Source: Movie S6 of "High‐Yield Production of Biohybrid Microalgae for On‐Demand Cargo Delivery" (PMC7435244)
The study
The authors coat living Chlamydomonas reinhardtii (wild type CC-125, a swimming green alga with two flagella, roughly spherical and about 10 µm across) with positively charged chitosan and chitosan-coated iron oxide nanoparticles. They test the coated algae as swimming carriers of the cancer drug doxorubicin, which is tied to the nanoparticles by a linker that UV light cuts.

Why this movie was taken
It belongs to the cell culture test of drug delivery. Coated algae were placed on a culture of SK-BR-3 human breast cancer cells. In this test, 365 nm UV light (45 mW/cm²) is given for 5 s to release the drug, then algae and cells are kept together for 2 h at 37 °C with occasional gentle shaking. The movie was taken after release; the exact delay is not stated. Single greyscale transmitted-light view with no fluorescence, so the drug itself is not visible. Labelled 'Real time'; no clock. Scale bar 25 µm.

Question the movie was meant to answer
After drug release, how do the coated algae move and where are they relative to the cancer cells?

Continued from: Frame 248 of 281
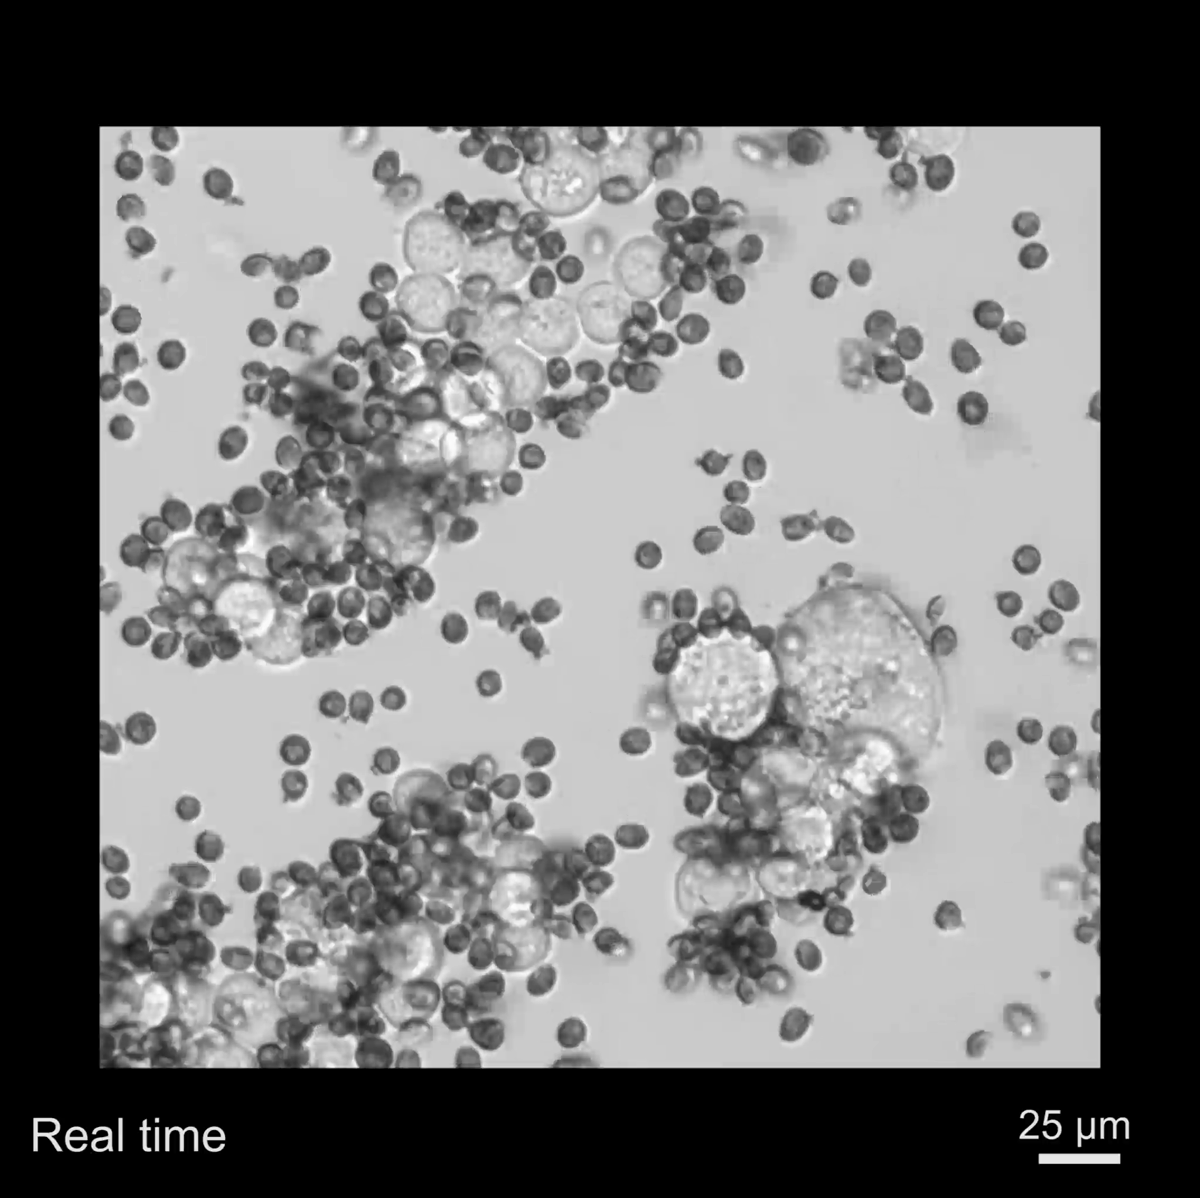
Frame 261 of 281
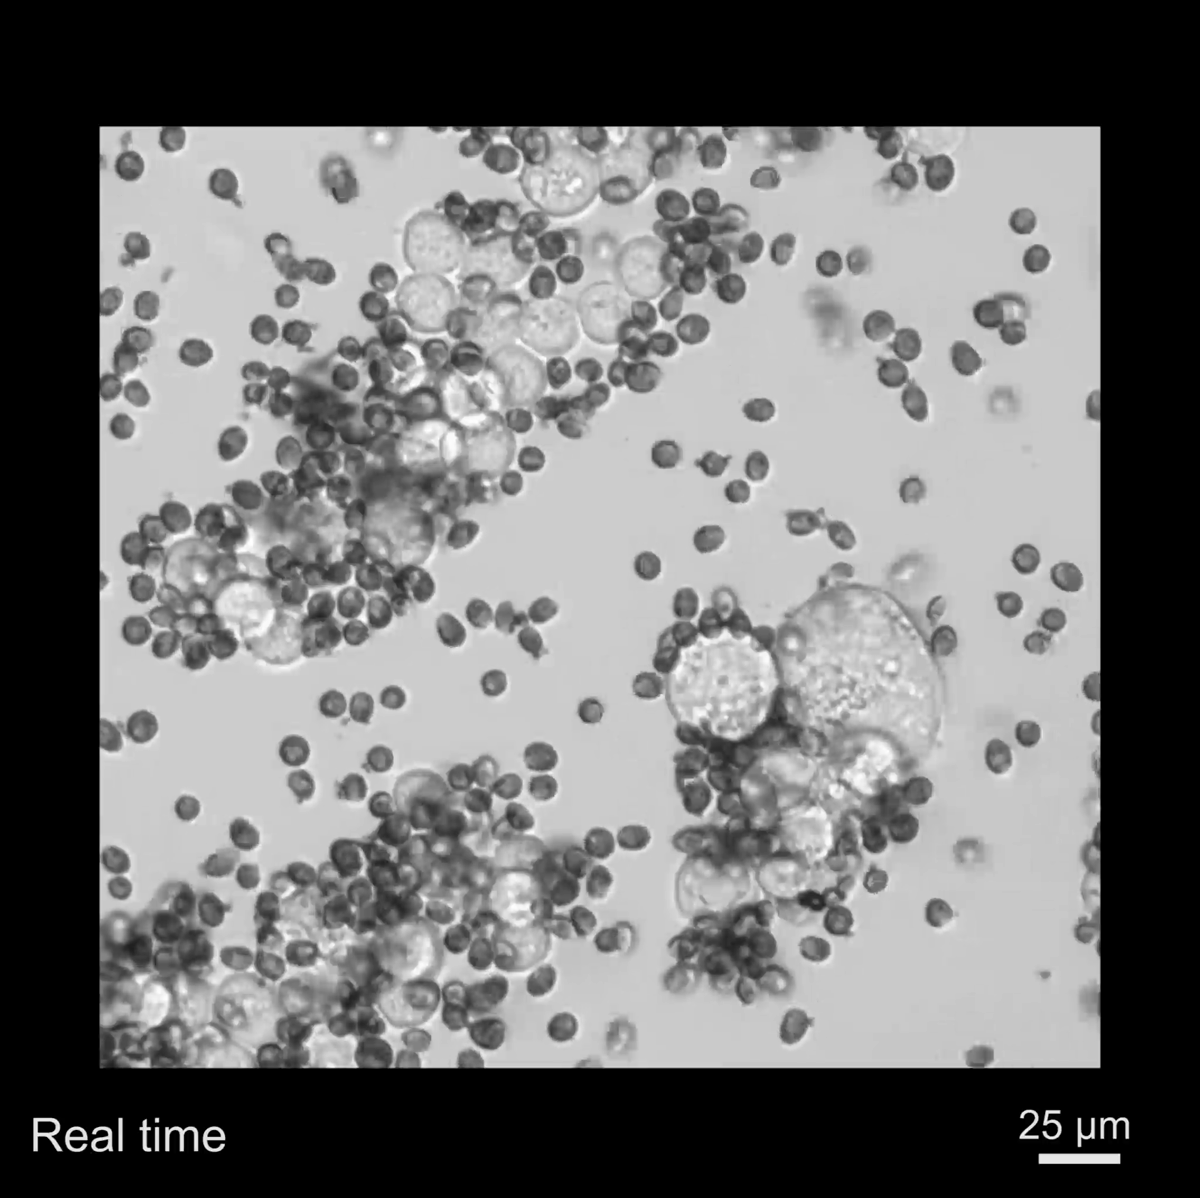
Coated algae swap places at the round cancer cell's free flank, so contact there remains temporary. The out-of-focus visitor slips along the cell toward the clump beneath it, while a sharply focused alga passes it and moves about 17 µm up to the flank. Another blurred alga leaves the outer rim layer, swimming about 38 µm into open medium before coming into focus. At the guessed playback rate this is roughly 73-88 µm/s, so even cells that lingered near the target keep vigorous motility.

The contact seen in the short chain was brief: one partner leaves, passing neighbours over about 30 µm and blurring midway, so no firm chitosan link held it.

Two more algae head toward the giant cell or its cluster from different sides, each covering about 31 µm, while a blurred one edges outward from its upper margin. These opposed paths favour self-propulsion over flow and show no consistent attraction. The inner rim and compact four persist; the cancer cells look unchanged.

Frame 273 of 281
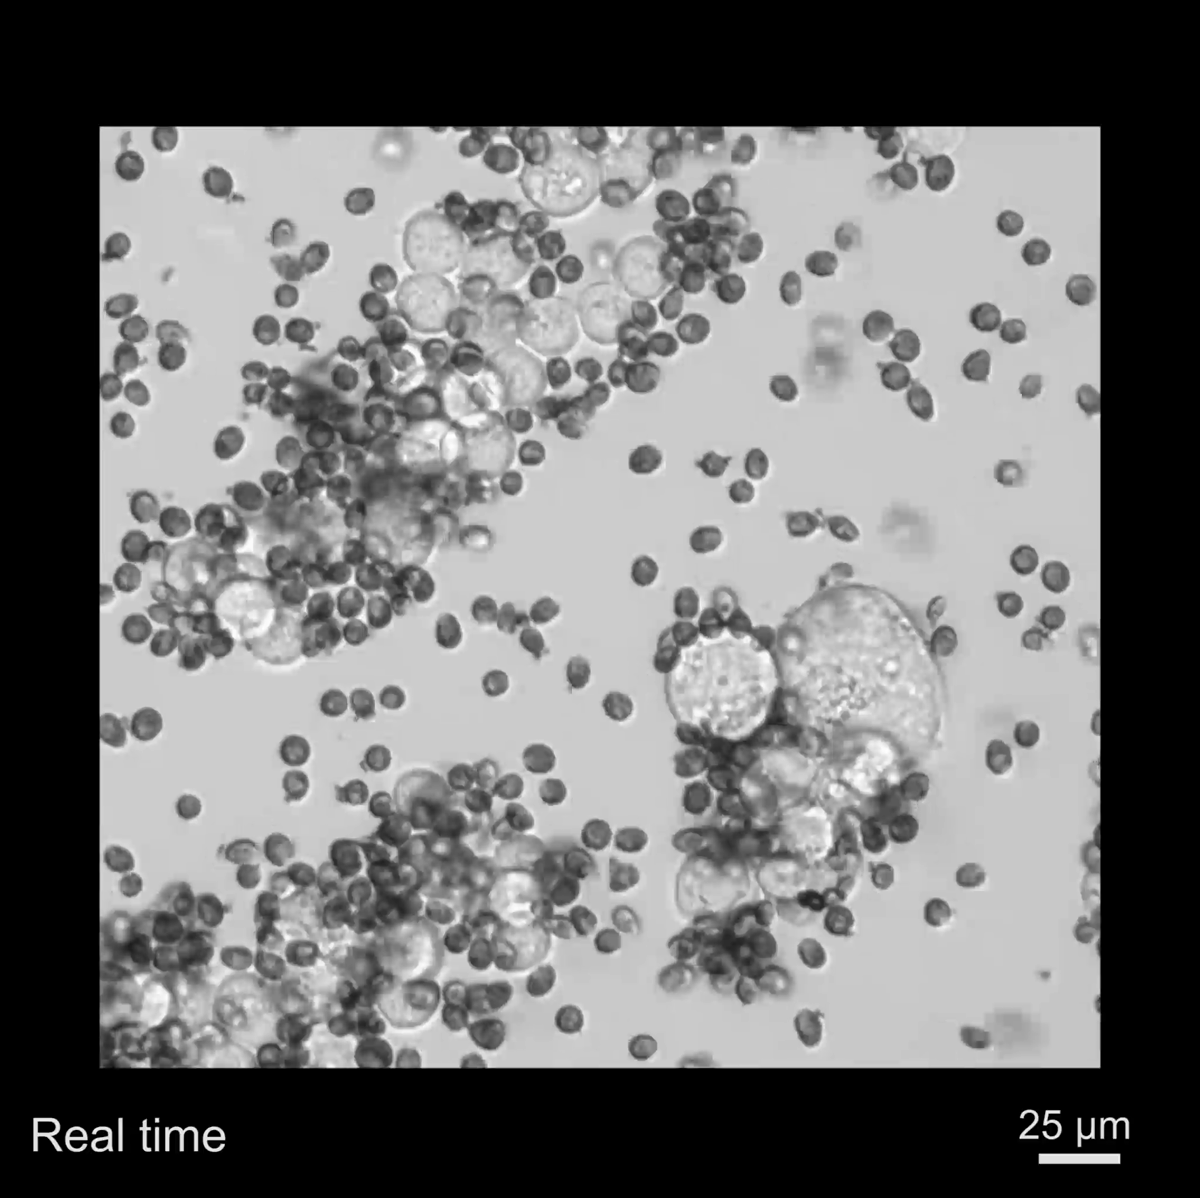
Coated algae release from the round cancer cell's flank as readily as they arrive. The sharply focused newcomer leaves, moving about 11 µm into open medium, while another alga already outside swims about 12 µm on a different heading, so contact again produced no lasting hold. The blurred alga from the giant cell's upper margin drifts about 14 µm farther out and fades, probably changing depth.

One of the algae that had been heading for the giant cell turns back about 30 µm short of its margin, ending about 30 µm from where it started and going out of focus. At the guessed playback rate this is roughly 60-75 µm/s. The turn probably reflects uneven flagellar thrust or a helical path; it happens without contact and gives no sign of attraction to the cancer cell.

In open medium, a blurred swimmer comes out from behind a stationary pair, sharpening over about 22 µm without disturbing it, so it probably crossed at another depth. The inner rim and compact four still hold, and the cancer cells look unchanged.

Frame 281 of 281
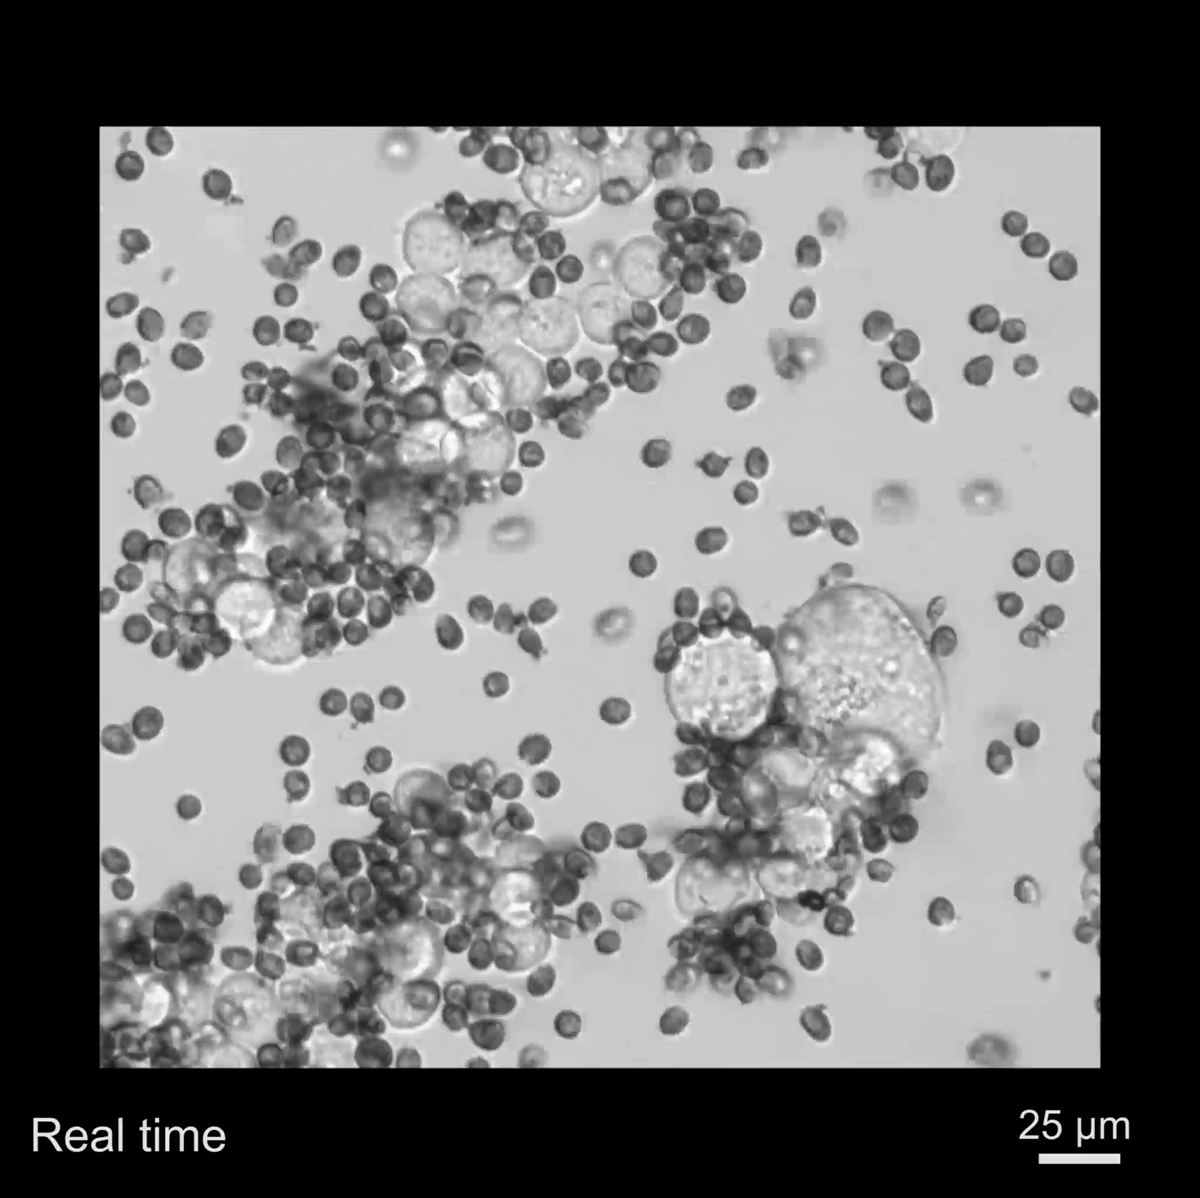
Coated algae remain motile to the end, still passing between open medium and the cancer-cell clusters. One in open medium swims about 18 µm toward the round cancer cell's free flank but leaves focus before reaching it; at the guessed playback rate, this is roughly 55-70 µm/s. Another travels about 13 µm toward the clump beneath the giant cell's cluster, while a blurred alga moves about 11 µm away from the upper cluster. Their differing headings again favour flagella over flow or shared attraction. The linked trio, still blurred, shifts about 12 µm without breaking up. In open medium, an alga comes about 9 µm to line up with a pair, too late to judge attachment.

The inner rim and compact four persist, so the clip ends with freely exchanging swimmers around a fixed population. That supports preserved motility after release, but not targeting or the cause of holding. The cancer cells look unchanged, which says little about doxorubicin: the cells are watched for probably only seven to nine seconds, and the drug is invisible.

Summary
Living *Chlamydomonas*, coated with chitosan and nanoparticles, share the dish with SK-BR-3 cancer cells in two states: free swimmers and held cells. From frame 62 to 281 (about 7-9 s if playback is 25-30 frames per second, a guess), swimmers cross open medium, change depth and turn sharply (frames 174-186). Their opposed headings past motionless neighbours point to flagella rather than flow. The fastest runs, around frames 198-261, would be roughly 70-90 µm/s at that playback rate, within the usual range of uncoated cells, but a typical moving alga makes only about 1 µm per frame, or 25-30 µm/s.

Swimmers reach cancer-cell margins and leave again throughout (frames 79-89, 96-104, 133-146, 261-273). Even a long-standing outer-layer alga slips free near frame 195 and later passes the rim out of focus. An inner row on the round cancer cell and most packed algae stay put, perhaps through chitosan bridging, flagellar adhesion or crowding. Three linked algae rotate, bend and cross the "compact" group of four as one unit (frames 174-281), and the four itself opens into a zigzag chain by frame 236, so such links are flexible. The cancer cells show no clear change, and the drug is invisible.

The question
Partly. After release, some coated algae swim vigorously in three dimensions while many remain stationary, and algae lie both against the cancer-cell clusters and in open medium. Frames 79, 198 and 261 best show motility; comparing frames 62 and 281 shows the persistent inner rim and packed algae. Proximity is clear, but attraction is not: approaches and departures have no consistent direction, and most new contacts that could be followed were brief. Overlap at different depths makes some contacts uncertain.

The study's other movies help only in part. If all play at the same rate, moving coated algae in TAP medium (Movie S2) are faster, with a median of about 1.9 µm per frame, and most of them move. Bare algae in TAP (Movie S1) have a median near 1.1 and include many still cells, pairs and clumps, so stillness and grouping do not require chitosan. Medium, crowding, focus, handling and UV all differ, so the slowing here has no known cause. Without a view before UV, or uncoated algae on these cancer cells, the movie cannot isolate the effect of coat or release, or show whether the drug reached the cancer cells.

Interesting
Algae hold one arc of the round cancer cell and the clump beneath it, while its free flank and most of the giant cell's margin keep few, despite visits. Cancer-cell surfaces may differ in stickiness, or early settling may explain it. The pattern is clear, the cause unknown. Compare uncoated and coated algae on stained cancer cells, tracked in 3D.

Two algae above the round cell have a small body between them and stay paired while shifting together by several micrometres (frames 62-281). It may be a flexible coat bridge; moderately sure of the pairing, unsure of the material. Label chitosan fluorescently, or digest it with chitosanase, and include uncoated cells to check for unseparated daughters.

One unusually large, dark alga, about 12 µm across, travels only some 20 µm between frames 62 and 158. It could be a mother cell nearing division or a heavily coated cell; this is tentative. Measure speed against cell size, DNA content and iron load.

